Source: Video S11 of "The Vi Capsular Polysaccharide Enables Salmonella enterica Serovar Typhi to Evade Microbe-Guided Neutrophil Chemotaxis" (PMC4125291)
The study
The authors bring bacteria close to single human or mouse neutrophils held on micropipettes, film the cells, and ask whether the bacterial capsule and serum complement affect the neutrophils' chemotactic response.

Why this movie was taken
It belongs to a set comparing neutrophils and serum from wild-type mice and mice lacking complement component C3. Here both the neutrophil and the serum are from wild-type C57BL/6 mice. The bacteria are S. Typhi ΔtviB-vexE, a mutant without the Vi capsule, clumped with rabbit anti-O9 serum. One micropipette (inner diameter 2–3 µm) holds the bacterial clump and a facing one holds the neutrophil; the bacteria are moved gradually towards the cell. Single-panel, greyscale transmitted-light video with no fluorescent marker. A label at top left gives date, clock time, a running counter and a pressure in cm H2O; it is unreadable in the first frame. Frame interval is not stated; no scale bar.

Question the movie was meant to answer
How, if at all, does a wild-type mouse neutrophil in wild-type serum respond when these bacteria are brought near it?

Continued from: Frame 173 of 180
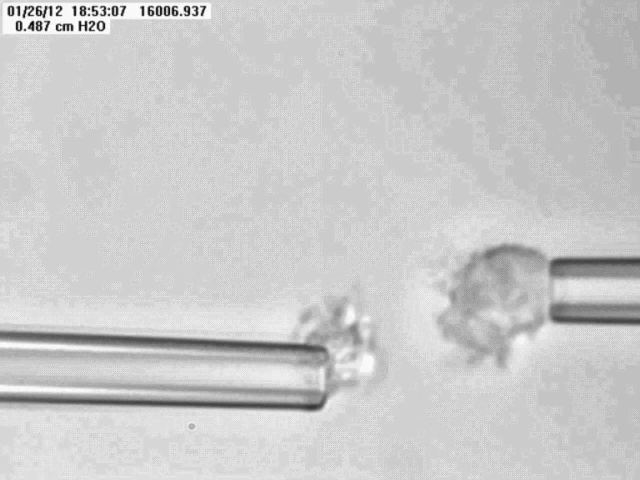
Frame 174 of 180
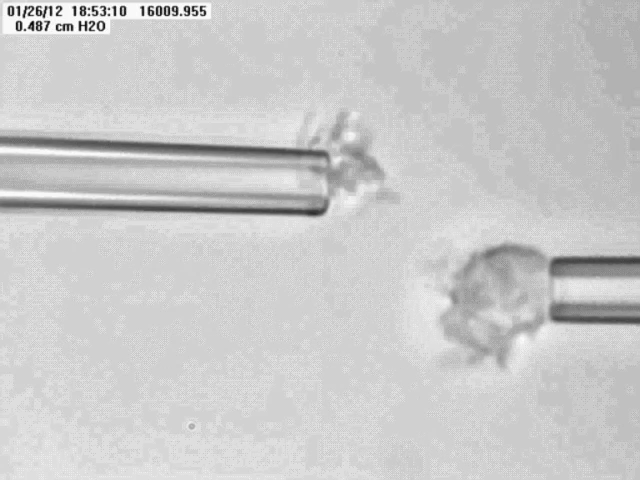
The neutrophil has not yet responded, but the operator has set up a third redirection test by carrying the bacteria across the holding-pipette axis to the other side, toward the flank where the earlier smooth cap formed. In 3 seconds the clump swings by roughly 60 degrees as seen from the cell, and its nearest aggregates end up about two-thirds of a cell diameter away, slightly farther than before. The cell keeps its ragged front of beads and spikes, including the spike now on the side away from the clump, and its smooth rounded shoulder beside the holding pipette. Suction is steady.

Any C5a or formyl peptide gradient should now be somewhat weaker and tilted toward the border between the ragged front and that smooth shoulder. A cell tracking it should extend protrusion there and withdraw the far-side spikes. In the earlier switches the first shape changes came after roughly 6 to 20 seconds and the new front took from about half a minute to more than a minute to form, so the few frames left may show only the beginning of one, and an incomplete switch would not count against gradient sensing.

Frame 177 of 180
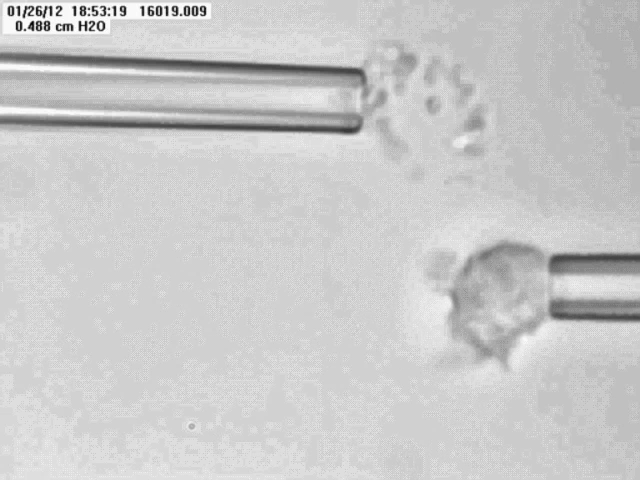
The neutrophil has only begun to change, while its attractant source has been broken up and spread around. In these 9 seconds the bacterial clump leaves its pipette mouth and separates into small groups, scattered over about a cell diameter beside the flank that once bore the smooth cap. The operator probably expelled it, so my early inference that antibody cross-linking held the aggregates firmly now looks too strong; suction probably helped. The nearest pieces remain about half to two-thirds of a cell diameter away, without contact.

The front's far-side lobe draws in slightly, while the lower spike persists. At the front corner nearer the bacteria, a faint fringe gathers into a pale, rounded, granule-poor knob, perhaps a new protrusion or bleb, though it is out of focus and could be a folded old ruffle.

The scattered source and any expelled fluid should broaden and stir a C5a or formyl peptide gradient, so this third redirection test is no longer clean.

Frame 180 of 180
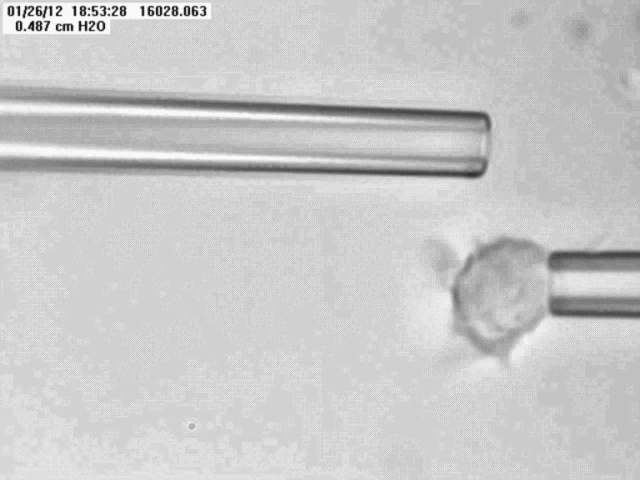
The neutrophil loses its attractant source before it can complete a third redirection. In these 9 seconds the operator moves the bacterial pipette closer and empties it. The bacteria thin out at its mouth, loose material appears briefly in the lumen, and by the end only a few out-of-focus pieces remain beyond it, more than a cell diameter away. One aggregate passes within roughly a third of a cell diameter without visible contact.

The cell's spikes soften slightly and the pale knob elongates beside the front corner, but it does not extend toward the bacteria. That is expected after so few seconds in a stirred, fading gradient, so the third test stays unresolved.

Across the movie, this wild-type neutrophil polarised before contact and re-aimed after two source moves, with no phagocytosis seen. This supports sensing of a diffusible attractant. C5a is a strong candidate, but separating it from formyl peptides requires the C3-deficient comparison.

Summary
Neutrophils in other work sense chemoattractants through G-protein-coupled receptors, which build actin at the side facing the source while myosin contracts the rear. Bacteria in serum can supply two such signals: C5a, generated through complement C3, and formyl peptides.

Here the neutrophil was angular in the unclocked opening frame and nearly round at about 18:44:35. By about 18:45:29 it had an oblique pale lobe, and by 18:46:20 a broad ruffled front on the side toward bacteria about a cell diameter away. The operator moved the clump to its flank by about 18:46:35. The near side began to extend within about 12 s, the old corner rounded by about 36 s, and the cell body shifted about a quarter of its diameter toward the clump. A smooth cap then faced the clump for over two minutes without net advance, while ruffles moved rearward and disappeared. After another move at about 18:50:20, the old cap began to lower within about 6–15 s, a new bulge formed beside it from about 18–24 s, and this front travelled round to the bacterial side, turning ragged by about 18:52:19. The source moved again at about 18:53:10 and was then expelled, so the final test was incomplete at 18:53:28. I saw no contact or phagocytosis.

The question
Yes: this wild-type mouse neutrophil responded before contact, by polarising and turning its protrusive side toward the bacteria. The strongest evidence is the switch after the move to the flank (frames 43–66), with the cap still facing the clump at frame 116. The second switch (frames 118–157) supports it, though frame 134 shows it incomplete and the later lobe pointed obliquely. The first polarisation (frames 4–38) is weaker evidence: it coincided with the pipette axis, the cell had been angular at the start, and the fine ruffling followed a pressure step.

This movie alone does not identify the attractant, but companion movies of the set help. A C3-deficient neutrophil in C3-deficient serum stayed nearly round as the bacteria were brought near, moved to its side and placed right beside it, whereas a C3-deficient neutrophil in wild-type serum pushed out a large lobe and re-aimed it, although that cell was already ragged before the bacteria arrived. A neutrophil lacking the C5a receptor stayed nearly round until the bacteria lay against it. These fit C5a made by serum complement and suggest that formyl peptides alone were not enough. In similar experiments on human neutrophils, the response to bacteria needed serum and was attributed mainly to C5a (PMC5445147). Each condition viewed here is a single cell, so none shows how typical the result is.

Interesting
1. Ruffles travelled from the cap to the opposite side and vanished (frames 66–116), with a further ruffle following the same path from about frame 105. This could be rearward cortical flow in a cell without a surface to grip, followed by membrane absorption. I am fairly sure of the movement and moderately sure of the cause; shifting focus is a concern. Labelled actin and membrane beads, with myosin or Arp2/3 inhibitors, would test it.

2. Both switches began within about 6–20 s, but the new front formed in about half a minute in the first and more than a minute in the second, which had a somewhat larger change in angle and a more distant source. In the second, the front moved round the margin instead of arising at the old rear. In neutrophil-like cells, the rear of a strongly polarised cell resists new receptor input (PMC8595366), but the signal may simply have been weaker here. Confidence is low with two events. Moving a C5a-filled pipette through set angles at constant distance would separate these.

3. The front was a smooth, granule-poor cap in one position and a beaded, spiky fringe later (frames 78–116 versus 157–173). This might reflect signal strength, adaptation or different actin assembly. Confidence is low, because distance, time and focus also differed. Graded C5a and formyl peptide doses with fluorescent actin imaging could test it.

